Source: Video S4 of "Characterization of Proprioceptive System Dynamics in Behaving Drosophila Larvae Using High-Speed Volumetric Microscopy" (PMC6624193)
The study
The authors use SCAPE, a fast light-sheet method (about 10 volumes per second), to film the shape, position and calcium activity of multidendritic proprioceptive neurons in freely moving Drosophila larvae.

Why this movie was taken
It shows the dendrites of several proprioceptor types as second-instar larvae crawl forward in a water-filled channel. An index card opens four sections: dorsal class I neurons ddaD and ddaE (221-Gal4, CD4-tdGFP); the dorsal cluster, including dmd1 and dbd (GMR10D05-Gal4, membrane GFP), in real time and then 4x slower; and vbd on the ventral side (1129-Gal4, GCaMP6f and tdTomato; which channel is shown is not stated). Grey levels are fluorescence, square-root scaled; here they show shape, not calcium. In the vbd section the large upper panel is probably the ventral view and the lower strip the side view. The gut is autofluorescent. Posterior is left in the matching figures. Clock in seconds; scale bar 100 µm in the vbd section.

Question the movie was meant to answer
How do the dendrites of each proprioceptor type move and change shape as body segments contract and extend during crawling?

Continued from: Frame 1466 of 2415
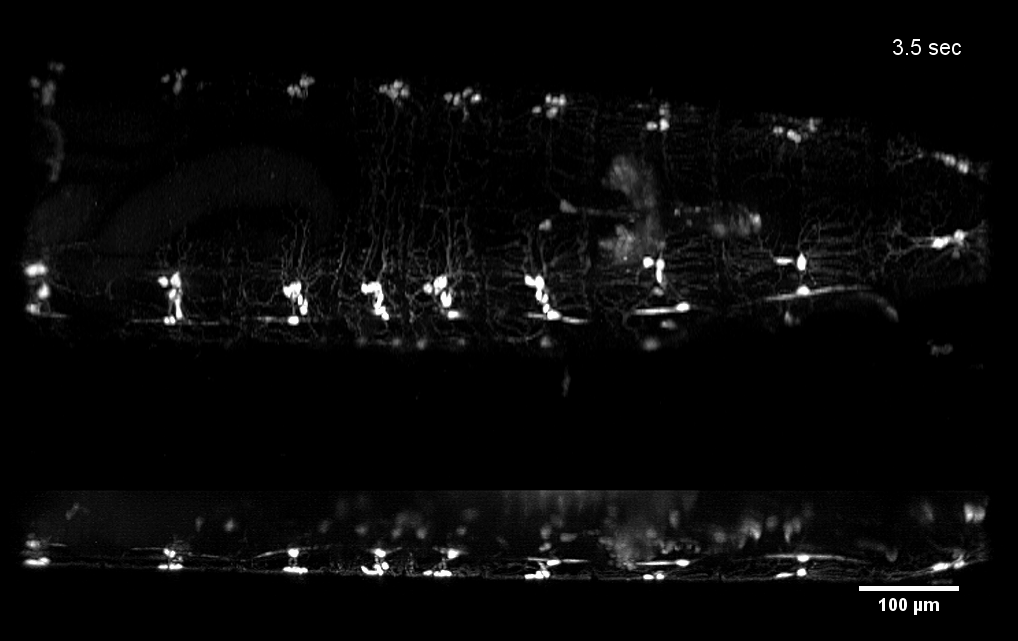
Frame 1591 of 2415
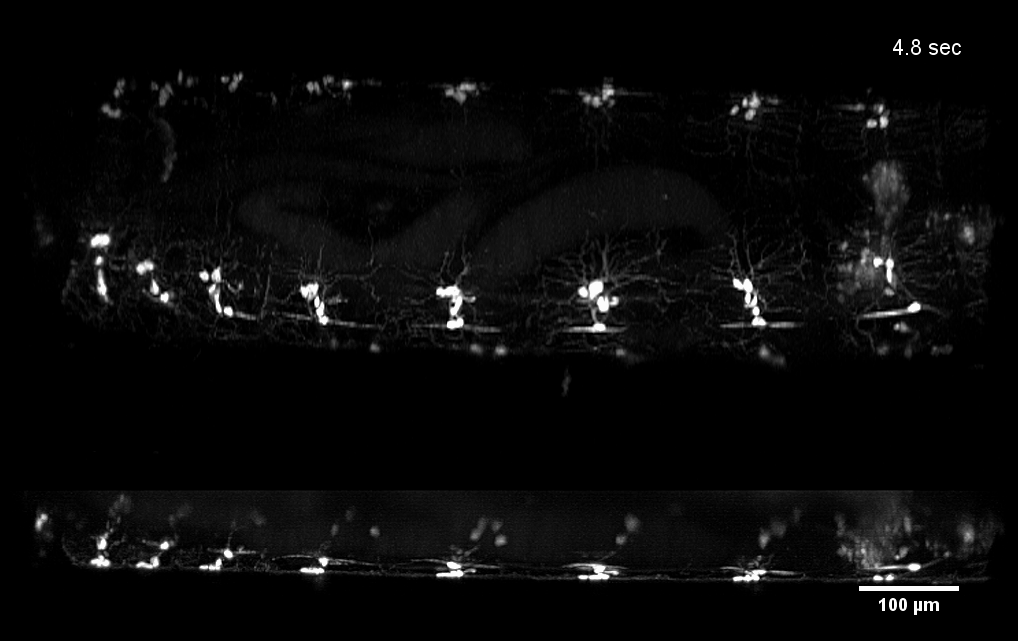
In the replay the larva carries its second wave out through the head end and starts a third, about 1.7 s after the second entered. Contraction moves from mid-body clusters at 3.5 s to the sixth and seventh at 3.9 s and leaves view by about 4.3 s, combs fanning open behind it. Between 4.3 and 4.8 s the rear neurons surge roughly 120 µm and crowd to about 58 µm apart, while reopened mid-body neurons stay put.

dbd depth follows the segment ahead as well as its own. The fifth visible segment has reopened behind its cluster by 3.9 s with dbd still about 16 µm deep, and dbd flattens to about 10 µm by 4.0–4.1 s as the gap ahead widens from about 105 to 126 µm. Earlier-reopened segments behave alike, so slow muscle thinning is not needed to explain it. Probable dmd1 processes now slant inward and headward in several extended segments.

The gut loop slides forward from 3.5 s, fastest at 4.1–4.6 s, gaining over 200 µm before the rear neurons move, then nearly stops. Unseen terminal segments are probably pushing it. Its backward slide before this lasted about 0.9 s, roughly half the stride, so the cycle has two substantial strokes rather than one stroke and a brief recoil.

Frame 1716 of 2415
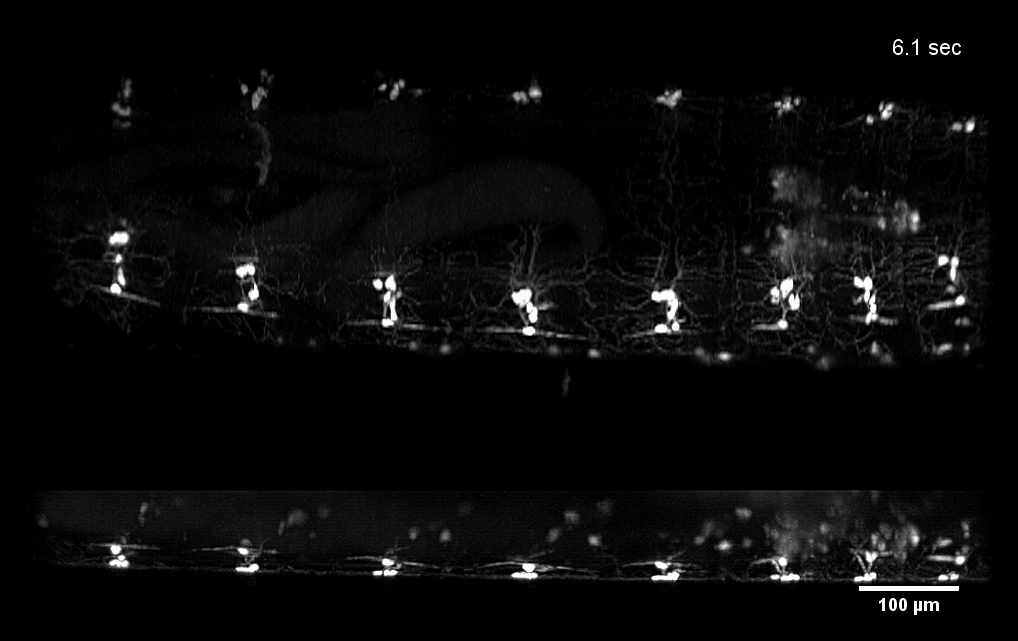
In the replay the larva carries its third wave through nearly the whole visible body. Contraction passes from the rear clusters at 4.8 s through the third and fourth at 5.2 to 5.4 s and reaches the front clusters by 6.1 s, still about 0.2 s per segment. The fourth and fifth clusters advance about 210 µm, then hold, with rear and mid-body combs fanned open again.

Between 5.9 and 6.1 s, dbd in the fifth segment drops from about 20 to 10 µm deep, again just as the gap ahead of it reopens. dbd probably stays deep because segments reopen from back to front, so its depth reports contraction on both sides of the cell. At 5.9 s a probable dmd1 process is traceable in that half-squeezed segment.

The gut loop slides back about 170 µm from 4.8 to 5.7 s, then rebounds forward, matching its previous cycle. Deep tissue near the head also drifts back about 100 µm until 5.9 s, while the front wall mostly holds still, and surges forward only as the wave arrives. Contracting mid-body segments probably drive fluid or viscera rearward.

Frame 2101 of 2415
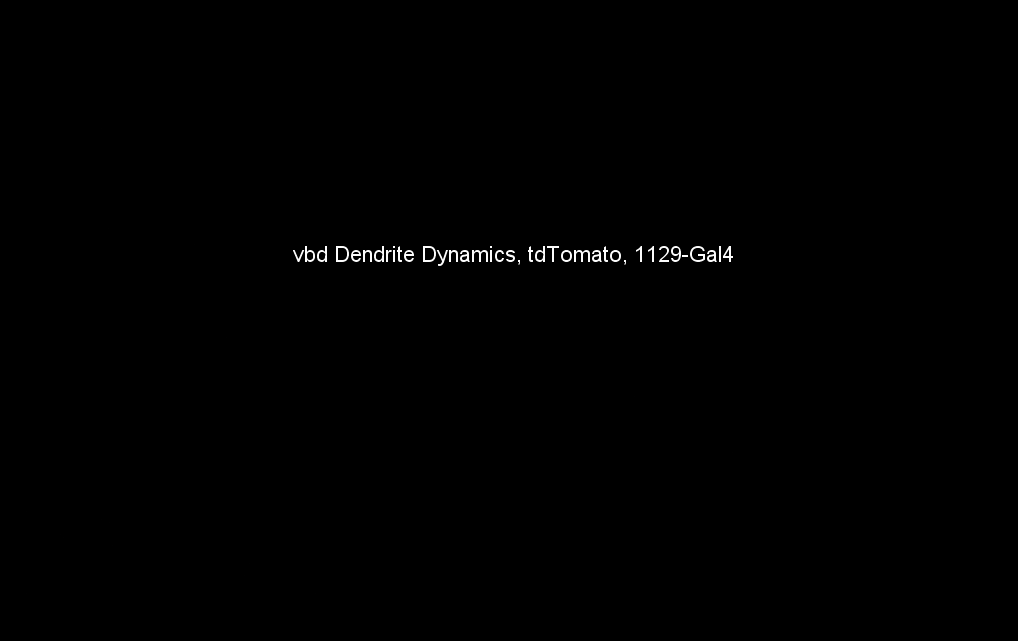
The larva finishes its third wave, completes a fourth and drives a fifth into the forward visible clusters before the replay ends at 10.0 s. Between 6.1 and 6.7 s the sixth and seventh clusters advance about 25 and 90 µm as their combs fan open, while the rearmost already moves up about 95 µm, so pushing the head end forward overlaps with recruiting the tail. The fourth squeeze crowds the tail clusters at 6.5–7.1 s, passes mid-body at about 7.6 s and leaves the front by 8.2 s, still about 0.2 s per segment. The fifth starts at about 8.6 s, so strides have slowed from about 1.7 to 2.1 s; combs reopen behind each wave.

In reopened mid-body and front segments dbd flattens from about 17 to 7 µm inside the class I layer, but in the rear ones it stays 16–18 µm deep, so each segment has its own resting depth. Probable dmd1 processes slant inward again. The gut loop surges forward over 350 µm by 7.0 s, fitting a push from the contracting tail, slides back about 165 µm by 7.9 s and surges again from 8.2 s.

The vbd card names tdTomato, settling the channel: this reporter does not sense calcium, so brightness changes will not report firing. If vbd behaves like dbd, it should shorten as ventral muscles contract, but no vbd neuron is visible yet.

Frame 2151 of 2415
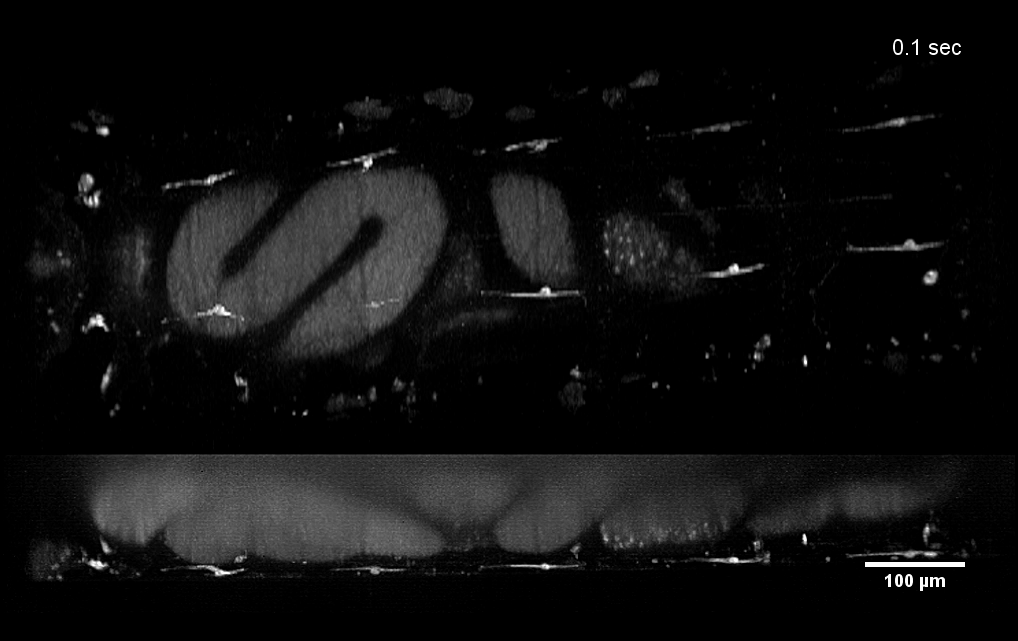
The larva's ventral position sensors appear in a new recording at 0.1 s, with tail segments probably already contracting. Two rows of vbd neurons run beneath the gut, roughly 160 to 185 µm apart forward of the tail. The well-resolved mid-body and front cells are straight bipolar threads about 100 µm long, lined up with the body axis, so their segments look extended.

The rearmost pair is instead bunched into clumps about 25 to 30 µm long, and the next cell in one row is kinked at its cell body and bowed side on. Smaller tail segments could explain shorter cells but not this bending, so shortening muscle probably compresses vbd until its dendrites fold. Whether they reopen behind a wave will test this.

In the extended segments vbd lies in a shallow, nearly flat layer, so length and curvature may be its main mechanical inputs. The large gut loop sits over the rear half; its movement cannot be judged yet.

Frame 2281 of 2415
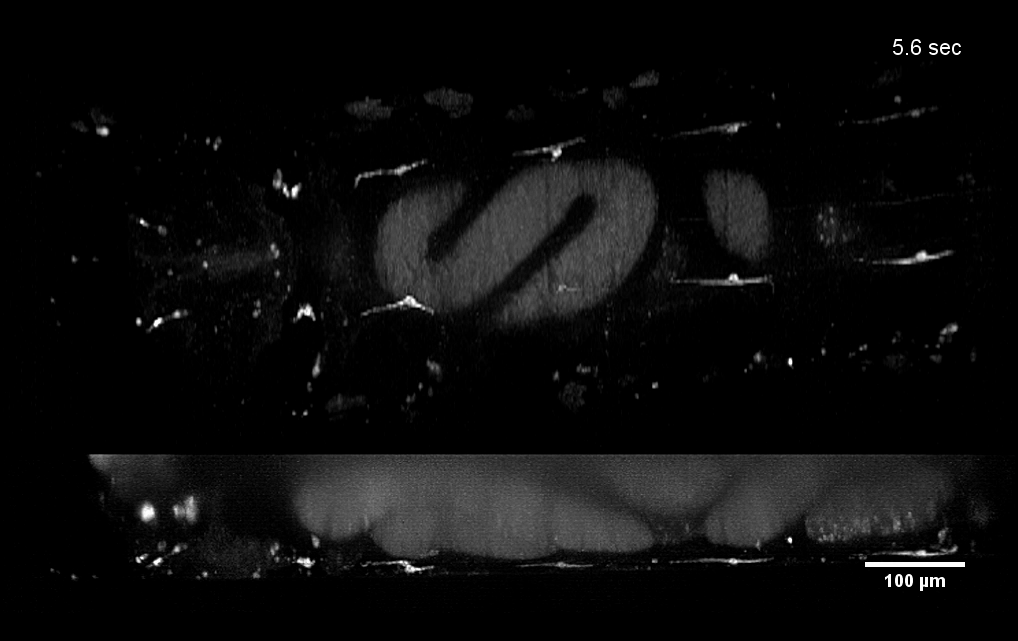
The larva completes one slow forward stride and starts another, showing that vbd folding reverses as each ventral segment re-extends. The squeeze passes from the rear vbd cells at 1.0 s through the next segments at 2.0 and 2.8 s to the front by 3.7 s, roughly 0.7 s per segment. Behind it the rear cells straighten again by 2.0–2.8 s, so the early clumping was contraction, not just small tail segments. By 5.6 s the cells have advanced about 180–200 µm, close to one segment length, and the tail pair is bunched to about 25 µm again.

vbd bends as it shortens: at 5.6 s the next cell is a shallow V about 70 µm across, with its cell body at the apex toward the midline, probably because its dendrite ends are drawn together. It bends in depth too. Side on, squeezed cells tilt so that they span about 11–15 µm of depth (1.6–2.8 s), with one dendrite end lifted inward, against about 5 µm once straight, so vbd shares some of dbd's inward tilt.

The gut loop slides back about 170 µm between 1.0 and 2.0 s as the wave passes, then moves forward about 100 µm by 4.7 s while the rear vbd cells hold still, again leading the wall, and about 350 µm in all by 5.6 s as the tail is drawn up.

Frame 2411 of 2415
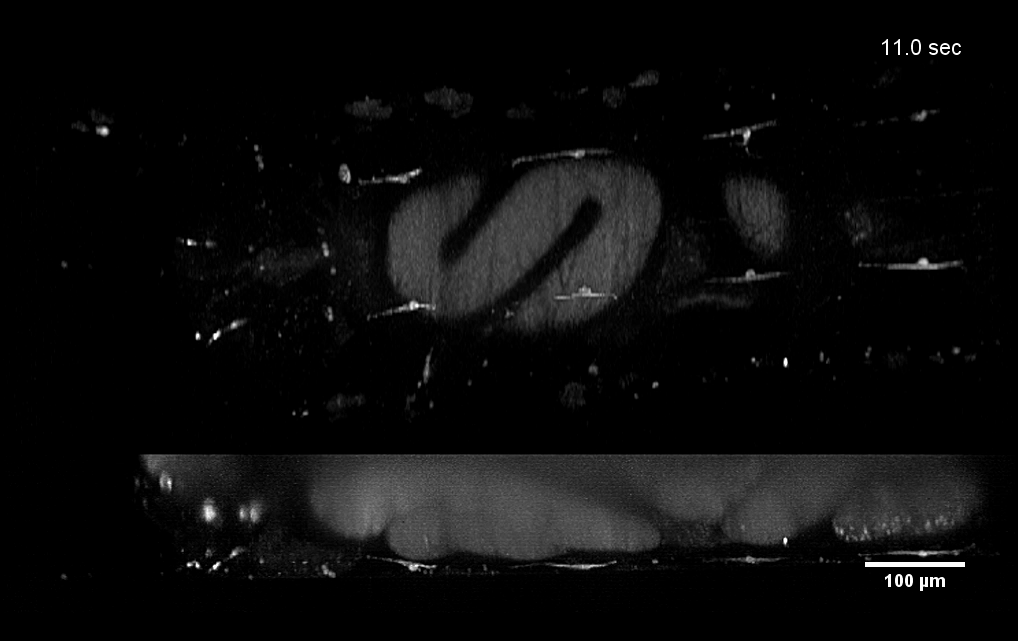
The larva sends a second slow contraction wave through the ventral wall, and each vbd neuron folds and reopens in turn. A cell already bent at 5.6 s draws from about 70 to 37 µm by 7.4 s, its cell body at the apex toward the midline, then is straight again 100 µm further forward at 8.3 s. The squeeze reaches the forward segments at 8.3 s and the head-side edge by 9.1 s, roughly 0.8 s per segment on both sides. By 10.1 s the mid-body and front cells are straight, about one segment ahead. This reversible bending could signal segment length, though tdTomato cannot show firing.

At 7.4 s the gut loop looks necked beside the folded cells, so contraction probably squeezes or lifts it as it slides back about 160 µm. It then rests until 10.1 s and advances about 140 µm by 11.0 s; the tail neurons move up about 80 µm while mid-body vbd holds still, so a third wave is probably starting.

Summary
Each body segment of the crawling larva carries proprioceptors whose dendrites are deformed as a muscle contraction wave travels from tail to head. In other work this deformation opens mechanosensitive channels, and the feedback helps the wave move on promptly.

In the first animal (0–25.5 s), dorsal class I arbors folded in turn about every 0.6–0.7 s per segment and fanned open behind the wave, with strides of 5–6 s.

The dorsal-cluster animal crawled faster, at about 0.2 s per segment and 1.7–2.1 s per stride. One recording is shown twice, in real time (0.1–9.8 s) and four times slower (0–10.0 s), so the slow waves are not extra repeats. Its combs folded while the dbd rods shortened and their cell bodies shifted inward.

In the ventral recording (0.1–11.0 s), vbd neurons bunched, bent and tilted inward at about 0.7–0.8 s per segment, then straightened about one segment further forward.

All the cells that could be followed reopened, so the sensors survive each stride and reset for the next. The viscera slid back and forth out of step with the wall.

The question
The movie answers the question partly. It is clear for class I, dbd and vbd shape. ddaD/ddaE arbors collapse from broad fans into crosswise bands and reopen (frames 331, 476, 781), and posterior branches sometimes crumple first, consistent with ddaE folding before ddaD; the authors report ddaE dendrites active first in their calcium movie. dbd shortens to about half its length, and at mid-body sits about 16 µm deep when squeezed against 7–9 µm when extended (976, 1006, 1466, 1716). vbd shortens from about 100 to 25–40 µm, bending at its cell body and tilting inward (2151, 2281, 2411).

dmd1 is answered weakly: probable processes slant inward and headward in extended segments but are mostly lost when squeezed. Extra ddaC branches may blur class I. Firing is not shown. Each section shows one recording.

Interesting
1. The gut surges forward as or before the tail is drawn up, then slides back by about 140–170 µm as mid-body segments contract (frames 976, 1466, 1716, 2411); deep tissue in the first animal does the same, about 190 µm forward and 60 µm back. The forward stroke fits the piston phase of larval crawling (PMC9199175). Displaced body fluid may drive the return, and sliding organs may load dmd1. I am confident of the motion, less so of the cause. Tracking gut, fluid beads and dmd1 together would test it.

2. dbd depth depends on neighbours and on position. It stays deep after the gap behind has reopened and flattens as the gap ahead reopens, for example about 16 to 10 µm between 3.9 and 4.1 s (frame 1591). Extended rear and front segments hold it at about 14–18 µm, mid-body ones at 7–9 µm. dbd could therefore report contraction on both sides of the cell. Confidence is moderate for the shape and low for the coding. Plotting depth against both gaps with labelled muscle and dbd calcium would test it.

3. vbd folds into a V with its cell body at the apex toward the midline, and tilts inward (2281, 2411). The cell body may act as a hinge, concentrating bending there. The shape is clear in a few cells; the function is a guess. Measuring curvature with calcium, and repeating it in channel mutants, would test it.

